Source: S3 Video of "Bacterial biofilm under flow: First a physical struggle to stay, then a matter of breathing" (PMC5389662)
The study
The authors grow Escherichia coli biofilms in small PDMS-on-glass channels of the same width (1 mm) and length (30 mm) but five different heights, all at the same medium flow rate (1 ml/h), so that the shear stress on the channel bottom differs between channels and across each channel's width. They film colonisation and ask what flow does to it.

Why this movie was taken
It is one of a set of five, one per channel height; this is the 500 µm channel. The strain is TG1 carrying the F' conjugation plasmid (F'tet), in minimal medium with glucose at 37°C. Cells were injected and left to settle for 1 h 30 before flow and imaging began. Brightfield, 20x objective, no fluorescent marker; biomass dims the transmitted light, so darker means more material. The right edge of the picture is the channel's side edge; the channel runs vertically in the picture. Original field about 430 × 330 µm (the movie may be rescaled). One frame every 5 min, about 20 h; no clock or scale bar.

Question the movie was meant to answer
Where on the channel bottom do bacteria settle and grow under flow at this channel height, and how does coverage change over time?

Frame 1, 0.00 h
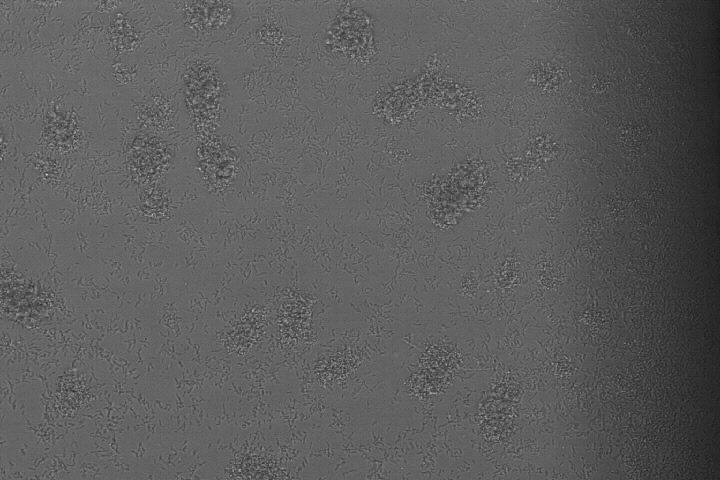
The bacteria here are E. coli TG1 on the floor of a channel, and their F' plasmid encodes conjugative pili. In other work, F pili link cells to each other early in biofilm formation and increase biofilm most under mechanical stress (PMC10076315). Medium brings glucose and oxygen and carries away unattached cells. At 1 ml/h through this cross-section it moves at roughly half a millimetre per second, so it crosses the channel in about a minute, far faster than E. coli divides. Only attached cells and their descendants can therefore build up. Shear on the floor is weak, estimated at about 5 mPa, and should fall further toward the side wall. The experiment asks whether settlement and growth follow that gradient.

At the start, the exposed floor carries a sparse founder population: single rods lying in all directions, roughly a third of the floor bare between them, and 25–30 clumps, mostly 15–45 µm across. Ninety minutes of division is too short for one cell to make such a clump, so they probably settled as aggregates, perhaps held together by pili. Within about 100 µm of the wall, rods already lie closer together and only about a tenth of the floor is bare, although the large clumps lie farther out. The darkness there is mostly the wall's shadow, so it cannot yet be read as biomass. A denser start beside the wall means that an early lead there need not come from growth under low drag. No flow-aligned pattern is obvious.

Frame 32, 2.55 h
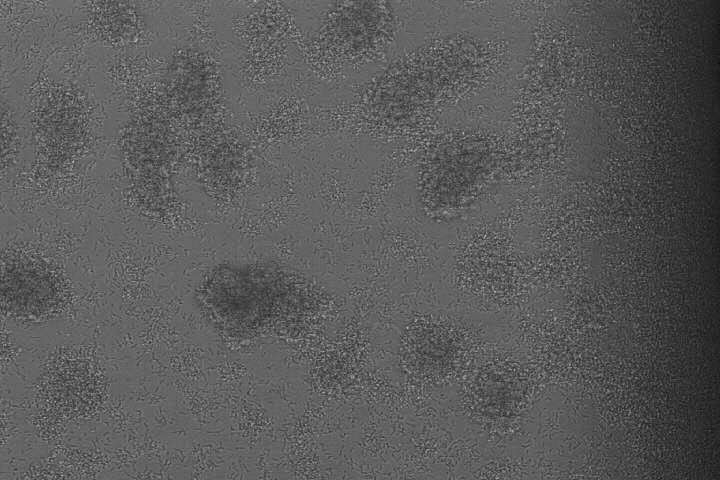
The biofilm is building up by division, by clumps moving and merging, and from a floor population that keeps rearranging. Most founder clumps enlarge in place, and some neighbours join. A dense clump entered the field at about 0.33 h, lodged against a resident clump and shifted only about 10 µm until 0.74 h. It then lurched some 70 µm along the channel in 25 minutes, up to about 5 µm per minute, changing outline as it went, and stopped against a resident pair by about 1.15 h. The resident it had touched vanished from its place, so it was probably peeled off and carried along. This stick–slip motion suggests that flow dragged the clump while contacts broke and re-formed, and two other clumps appear for a single frame each and are gone. One arm of a chevron-shaped clump nearer the wall swung the same way at about 0.8–1.1 h, which supports that flow direction and shows that clumps deform.

Between clumps, lone rods do not hold their places: almost none can be matched from one frame to the next, five minutes later, whereas clump texture partly persists. They probably crawl, pivot, or detach and are replaced. Such turnover could explain why division has not filled the bare floor, although some small groups have formed.

Toward the wall, patches have become denser and begun to connect. They started from more founders, so this is only a weak hint that low drag favours retention.

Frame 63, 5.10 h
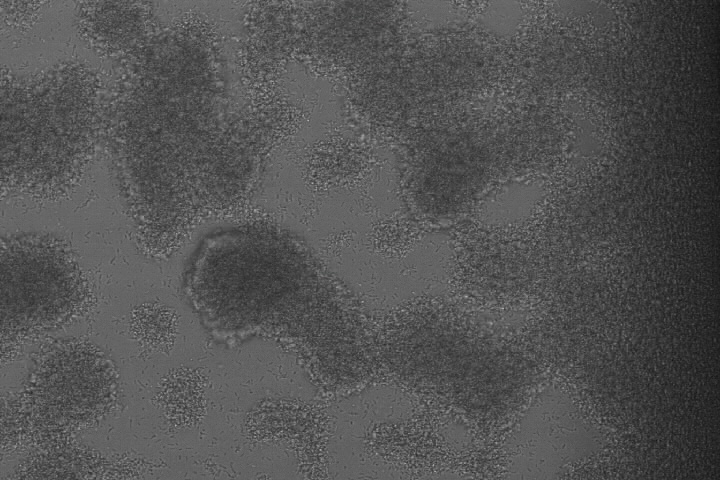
The biofilm is passing from separate clumps to a connected network, by growth in place and by gathering of cells. Large clumps swell and darken, so they probably thicken as well as spread. The mass that had lurched along the channel now extends mainly in the same direction: its downstream edge advances some 25–30 µm while its upstream edge stays within about 5 µm of its place. New cells may be pushed downstream, or flow may bend the soft upper part, but the base is now firmly anchored. Its strongly refracting rim is consistent with a steep edge rising above the focal plane. Farther from the wall, two elongated clumps that had joined at one end fill the space between them by about 4.3 h, and their upstream tip then takes in a small neighbouring group. Other bridges form mostly after that.

Between clumps, lone rods thin out while loose groups contract into compact microcolonies, and bare floor even widens briefly in the most exposed part. Division alone would not clear the floor, so the restless rods are probably caught by clumps, pulled together, perhaps by retracting F pili, or lost to the flow.

Beside the wall, patches have merged into a nearly continuous mat, with at most about 3% bare floor against 11–18% in the more exposed region. Darkening over time there, beyond the fixed wall shadow, must be biomass, but it is no greater than among the clumps, so this is a lead in coverage rather than thickness. Low drag and the denser start could both explain it.

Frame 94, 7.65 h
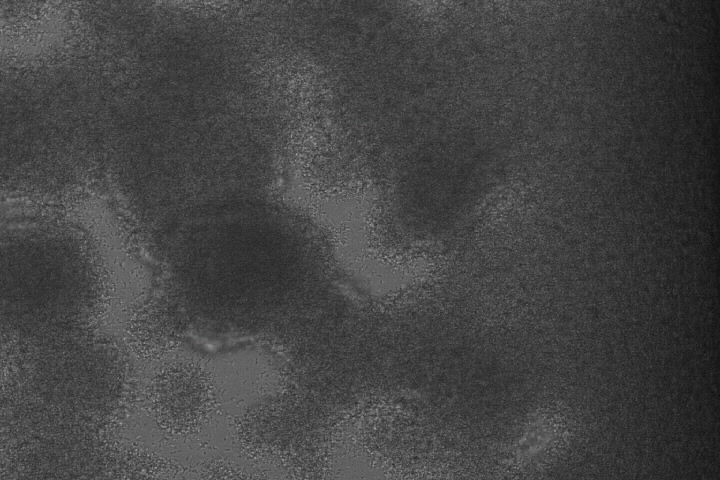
The biofilm is now closing into a nearly continuous, thickening layer, mainly by growth in place. The filled-in pair of clumps and the darkest mass press together and fuse by about 6.4 h. The mass then takes in a small neighbouring microcolony as their edges meet, with no renewed creep: its upstream edge moves only a few micrometres. Its dark core widens from roughly 65 to 90–95 µm. Single-cell texture fades in the thick regions while lone rods in the gaps stay sharp, so biomass is probably rising above the focal plane.

Another small microcolony stays separate, widening only from about 32 to 39 µm while its centre darkens. That is less spreading than simple doubling on the floor should give, so its cells are probably stacking upward, detaching, or both.

The wall-side mat fills its pockets and extends inward, leaving bare floor mainly in the more exposed region. That fits better retention under low drag, but equally the denser settlement there at the start. The thickest visible clumps also lie in the exposed region, so flow has not prevented thick growth, and founder position clearly matters.

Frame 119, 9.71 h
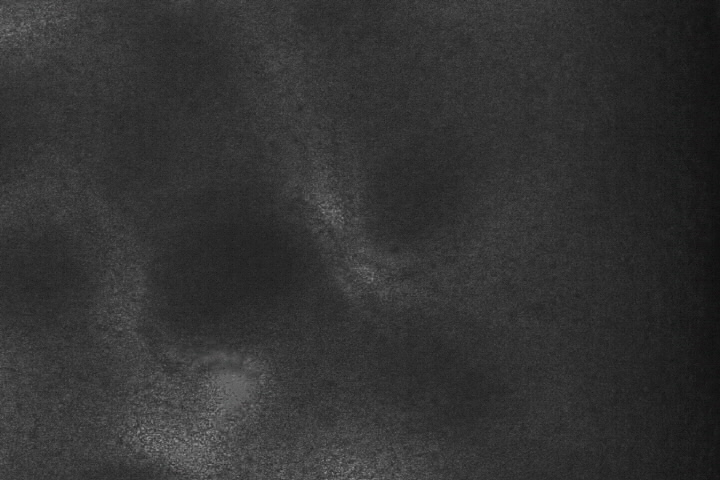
The biofilm has almost finished covering the floor and is now mainly thickening. The last thin patch near the wall fills by about 8.5 h. The small separate microcolony then loses its outline in the surrounding cells by about 9 h, as the mat reaches it more than by spreading itself. Cells advance from both sides into the gaps flanking the darkest mass, turning bare channels into granular seams by about 9.4–9.7 h. From about 8.5 h, the smooth, dark edge of another dense clump also rises into view from just upstream of the field. It advances only a few micrometres an hour, so it is probably growing or leaning in rather than drifting. Steady local closure points to division plus retention, though some capture of passing cells is possible.

One bare pocket, roughly 30 µm wide, persists against the mass's steep, refracting edge, which advances only about 10 µm. This is probably its upstream face, so local flow may hinder attachment there, but that is a guess. The pocket still passes about 94% of the light it passed at the start, so biomass on the channel roof above it must be thin.

Biomass dims nearly the whole field, and the darkest clumps still lie away from the wall. Closure came later in the exposed region, through flow, sparser founders or both, and coverage alone now distinguishes the two zones poorly.

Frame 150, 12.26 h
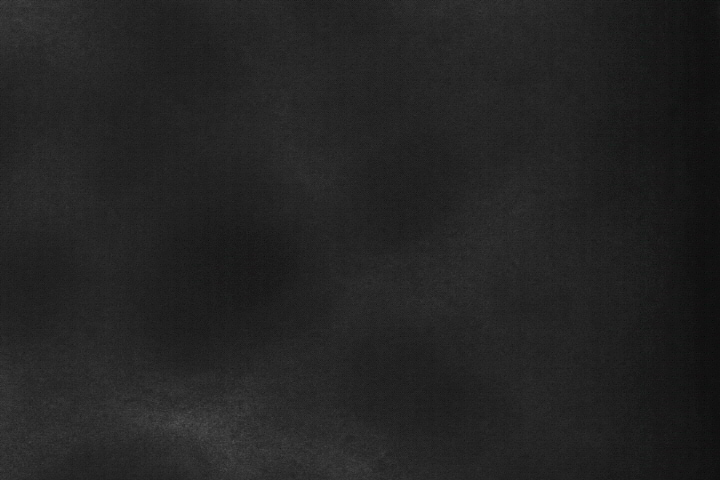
The biofilm closes its last visible bare floor and then gains material everywhere. Cells shrink the pocket upstream of the darkest mass by 10.1 h and cross it with granular texture by 10.5 h, so if flow hindered attachment there, it only delayed it. The mass's edge advances roughly 20 µm into this area without renewed creep, consistent with growth over firm anchoring. The dense clump at the upstream border of the field advances toward it by a similar amount, narrowing the thin area from the other side.

The seams between clumps then darken and lose cell texture, mostly by about 11.4 h. A smaller dense clump nearer the wall briefly shows a sharp refracting rim around 10.1 h, which fades as its surroundings darken, probably because they thicken around its steep flank. Growth probably continues mostly in upper cells that are better supplied with glucose and oxygen.

The thinnest remaining area lies between the darkest mass and this border clump, away from the wall. Floor coverage is now essentially complete, so only thickness could still differ between the zones. A belt 100–160 µm from the wall, outside the shadow, had absorbed slightly more light than the exposed floor until about 10 h. The exposed floor has now drawn level and slightly passed it, so the near-wall lead did not last. The shadow still hides the strip right beside the wall.

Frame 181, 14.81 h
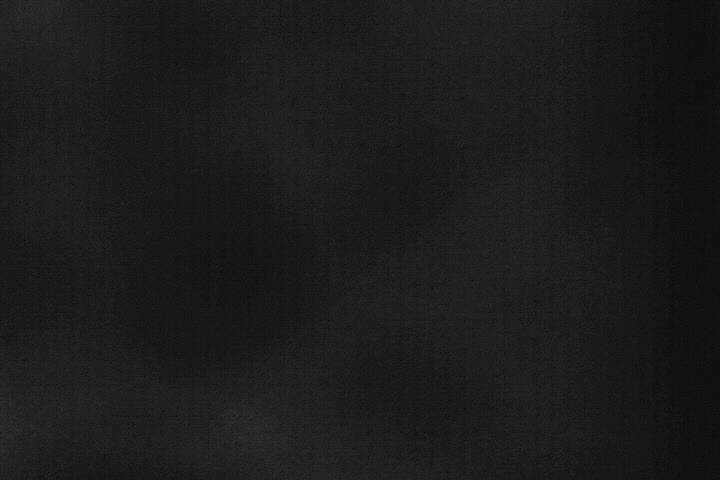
The biofilm keeps thickening over a fully covered floor, and the clearest gain is in its thinnest part, between the darkest mass and the dense clump at the upstream border. The middle of that area, directly in front of the border clump, gains absorbance about twice as fast as the mass and most of the exposed floor. By about 14 h it has become darker than the lighter remnants left on both sides of it. Its granular texture is mostly lost by about 13.5–14 h. The advance from two flanking clumps suggests growth and retention in place, perhaps with upper biomass leaning over the gap, rather than arrival of a drifting clump.

The darkest mass broadens modestly and its boundary softens, yet it and its neighbours keep their positions. No patch clears, so large-scale sloughing is not evident, although single-cell loss would be invisible here.

Elsewhere in the exposed region, absorbance rises at similar rates over the mass and over thinner biofilm, so there is no clear sign yet that cells deep in thick clumps slow down for lack of oxygen or glucose, as known in other biofilms. Just inside the wall shadow the gain is somewhat smaller. The zone right at the wall is too dark to show whether low drag still favours thicker growth.

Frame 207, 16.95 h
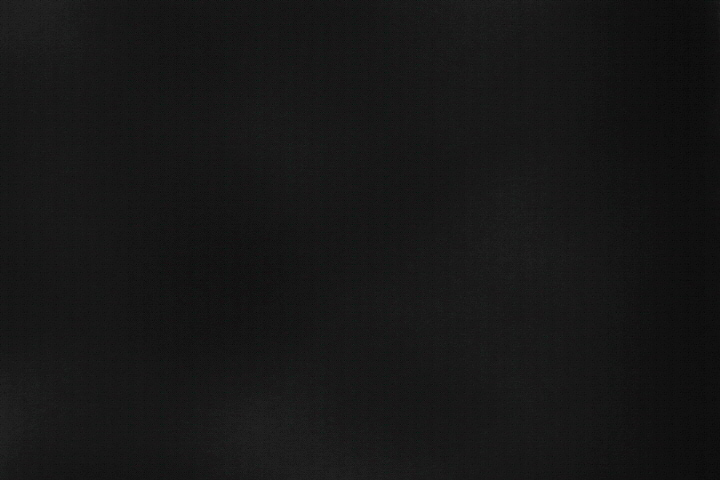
The biofilm is still gaining material across the field, and its founder clumps are losing their separate identities within one thick layer. The clump upstream and wallward of the darkest mass keeps an outline until about 16.2 h, then blends into its surroundings. The darkest mass also loses its edge but stays in place. The denser bridge between the mass and the clump at the upstream border keeps darkening, and the lighter remnants on both sides of it persist but shrink in contrast.

Growth with retention probably still exceeds loss, since no area visibly clears. Thin areas now gain absorbance faster than the mass. Slower growth deep inside the clumps could cause this, but so little light now gets through the mass that stray light and the camera's dark limit could hide its gain.

Just inside the wall shadow, the biofilm remains slightly lighter than around the darkest mass. Low drag has therefore not produced an obvious thickness advantage there, and founder clump position still seems important.

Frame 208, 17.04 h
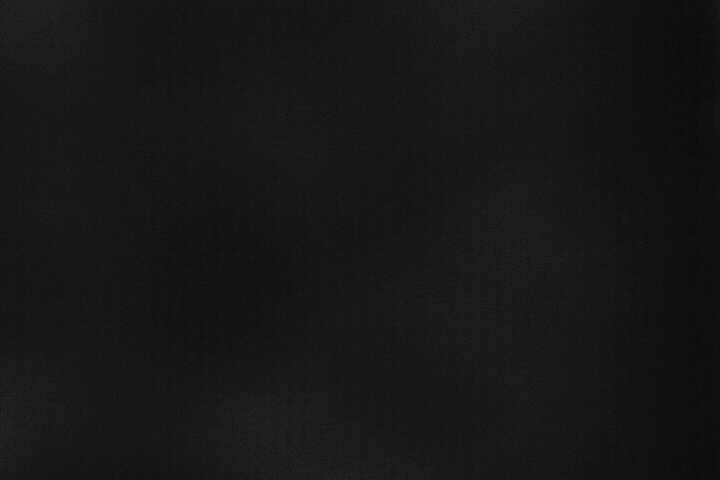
The biofilm does not visibly change in these five minutes, as expected for an interval much shorter than one E. coli division under most conditions. Averaged over the whole field, transmitted light falls by about 0.5%, in line with a slow, continuing net gain. No patch clears and no clump shifts, so the layer remains attached under flow, although loss or capture of single cells would be invisible here.

The darkest mass still blocks the most light outside the wall shadow, as a diffuse core where it anchored hours ago. Thinner biofilm remains upstream of it, in the corners farthest from the wall, and in a broad patch just inside the wall shadow. Founder clumps have therefore lost their edges but not their imprint on how biomass is distributed, probably because daughters mostly stay near their parents. The lighter patch near the wall again gives no sign that low drag produced a thicker layer there. So little light gets through that local thickness changes over five minutes would be lost in camera and compression noise.

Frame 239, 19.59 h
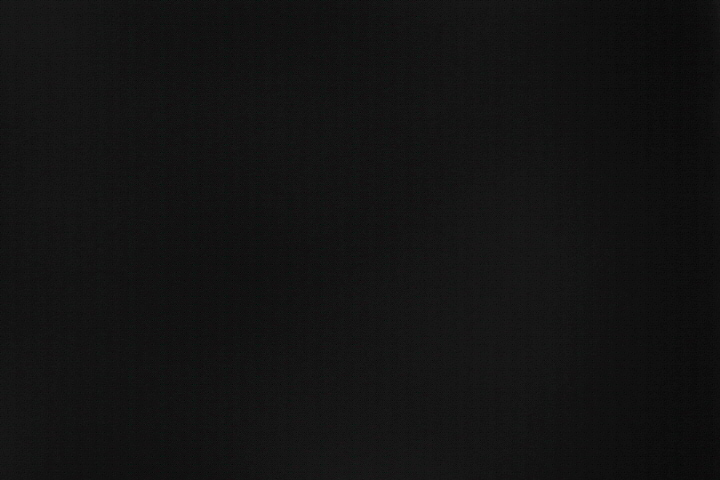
The biofilm is still gaining material and evening out, with its thinnest exposed parts changing most. Upstream of the darkest mass, cells cut the remaining light by about 30%, against about 9% over the mass itself, and the distinct lighter remnant there has mostly faded by about 18.8 h. The darkest mass stays in place as its core blends into a broad dark area that spreads away from the wall and along the channel. No patch clears, so retained growth probably still exceeds loss. The gradual dimming suggests slow growth in the better-fed upper cells, but scattering and the camera's dark limit also flatten contrast, so equal thickness is not shown.

The lightest biofilm now lies in one corner farthest from the wall, along the upstream border of the field, and in a broad patch just inside the wall shadow, all about equally light. The near-wall patch dimmed by only about 14%. At this channel height, the wall side thus had an early lead in coverage, from denser settlement, low drag or both, but no visible lasting lead in biomass. The more exposed region ended mostly more opaque, probably because large founder clumps anchored there. Better nutrient supply from the faster flow could add to this, but nothing here tests it.

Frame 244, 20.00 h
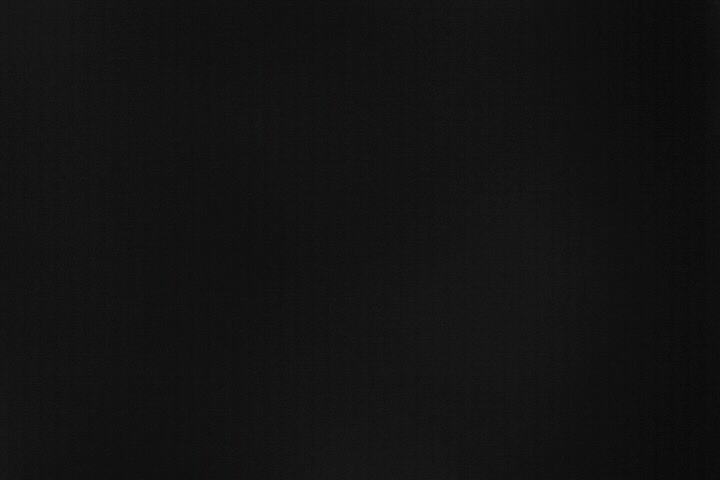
The biofilm is still slowly gaining material over these 25 minutes, with its distribution unchanged. The change is too small to see in any one place, but averaged over the field transmitted light falls by about 2%, well beyond frame-to-frame noise and nearly as fast as over the preceding hours. Growth and retention therefore probably still exceed loss, and no plateau has been reached. No patch clears, so cells and matrix still resist the flow without visible sloughing.

The area around the darkest mass remains more opaque than the broad patch just inside the wall shadow. Lighter biofilm also persists at one corner farthest from the wall and along the upstream border of the field.

From roughly channel centre toward the wall, cells thus colonised the whole visible floor despite the drag gradient. Low drag may have helped early coverage near the wall, but rods were already denser there at the start, while founder clumps shaped where biomass accumulated later. The wall shadow still prevents a thickness comparison right at the edge.

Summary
E. coli TG1 carrying F'tet builds this biofilm by attachment, division and retention, while the flow supplies medium and removes loose cells. At 0 h, single rods and 25–30 clumps are scattered over the floor, and rods are already denser beside the wall. Lone rods rearrange almost completely every five minutes, while clumps hold together. One dense clump lodges at about 0.4 h, lurches some 70 µm along the channel between 0.74 and 1.15 h, then anchors and extends mainly downstream. By 5.1 h clumps are swelling and joining, lone rods thin out between them, and a nearly continuous mat lies beside the wall. By 7.65 h bare floor remains mainly in the more exposed region, and the last visible pocket closes at about 10.5 h. From about 8.5 h a second dense clump grows in from the upstream border and by about 14 h bridges the thinnest area. The layer gains material and evens out to the end: light still falls about 2% in the last 25 minutes. No large-scale sloughing is seen. F pili probably help cells cohere, as known from other work (PMC10076315), but they are not visible here.

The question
At 500 µm height, bacteria settle and grow across the whole visible floor, from near the channel centre to the wall. At 0 h roughly a third of the exposed floor is bare, against about a tenth beside the wall. The wall side closes first (5.1–7.65 h), and coverage is essentially complete by about 10.5 h. Low drag may have helped this lead, but denser settlement could explain it. The lead is in coverage, not lasting biomass: after about 10–12 h the exposed region absorbs more light than the belt just outside the wall shadow. The strip right at the wall stays hidden by shadow. Roof biomass was thin until about 10 h, since the last bare pocket still passed about 94% of its starting light; later it is unknown.

The companion movies show where this height sits. In the 1 mm and 750 µm channels clumps likewise colonise the whole visible floor. In the 350 and 250 µm channels the exposed floor stays nearly bare for hours, while a thick biofilm starts beside the wall and advances inward. Exclusion from the exposed floor thus appears between 500 and 350 µm, where estimated shear roughly doubles from about 5 mPa. Each height is shown by one field.

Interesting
Stick–slip and arrest: the clump paused, lurched at up to about 5 µm per minute, apparently peeled off a resident clump, then stayed put and extended downstream. Attachment may have strengthened through new contacts or matrix. The movement is clear; the mechanism is uncertain. Step the flow up after different settling times, with and without the F' plasmid, and track clumps.

Restless lone rods: they turn over within five minutes and later thin out as loose groups compact (2.55–5.1 h). They may crawl, be reeled in by pili, or detach and be replaced. I am confident of the pattern, not the cause. Image fluorescent single cells every few seconds in F', plasmid-free and pilus-defective strains, and count cells in the effluent.

Founder imprint: the darkest mass stayed where it anchored, although its contrast faded. Below the exclusion threshold, early clumps may shape later biomass more than local drag does. I am moderately sure, from one field. Seed clump-free suspensions, or mix two fluorescent strains, and map lineages and thickness by confocal microscopy across the full width.

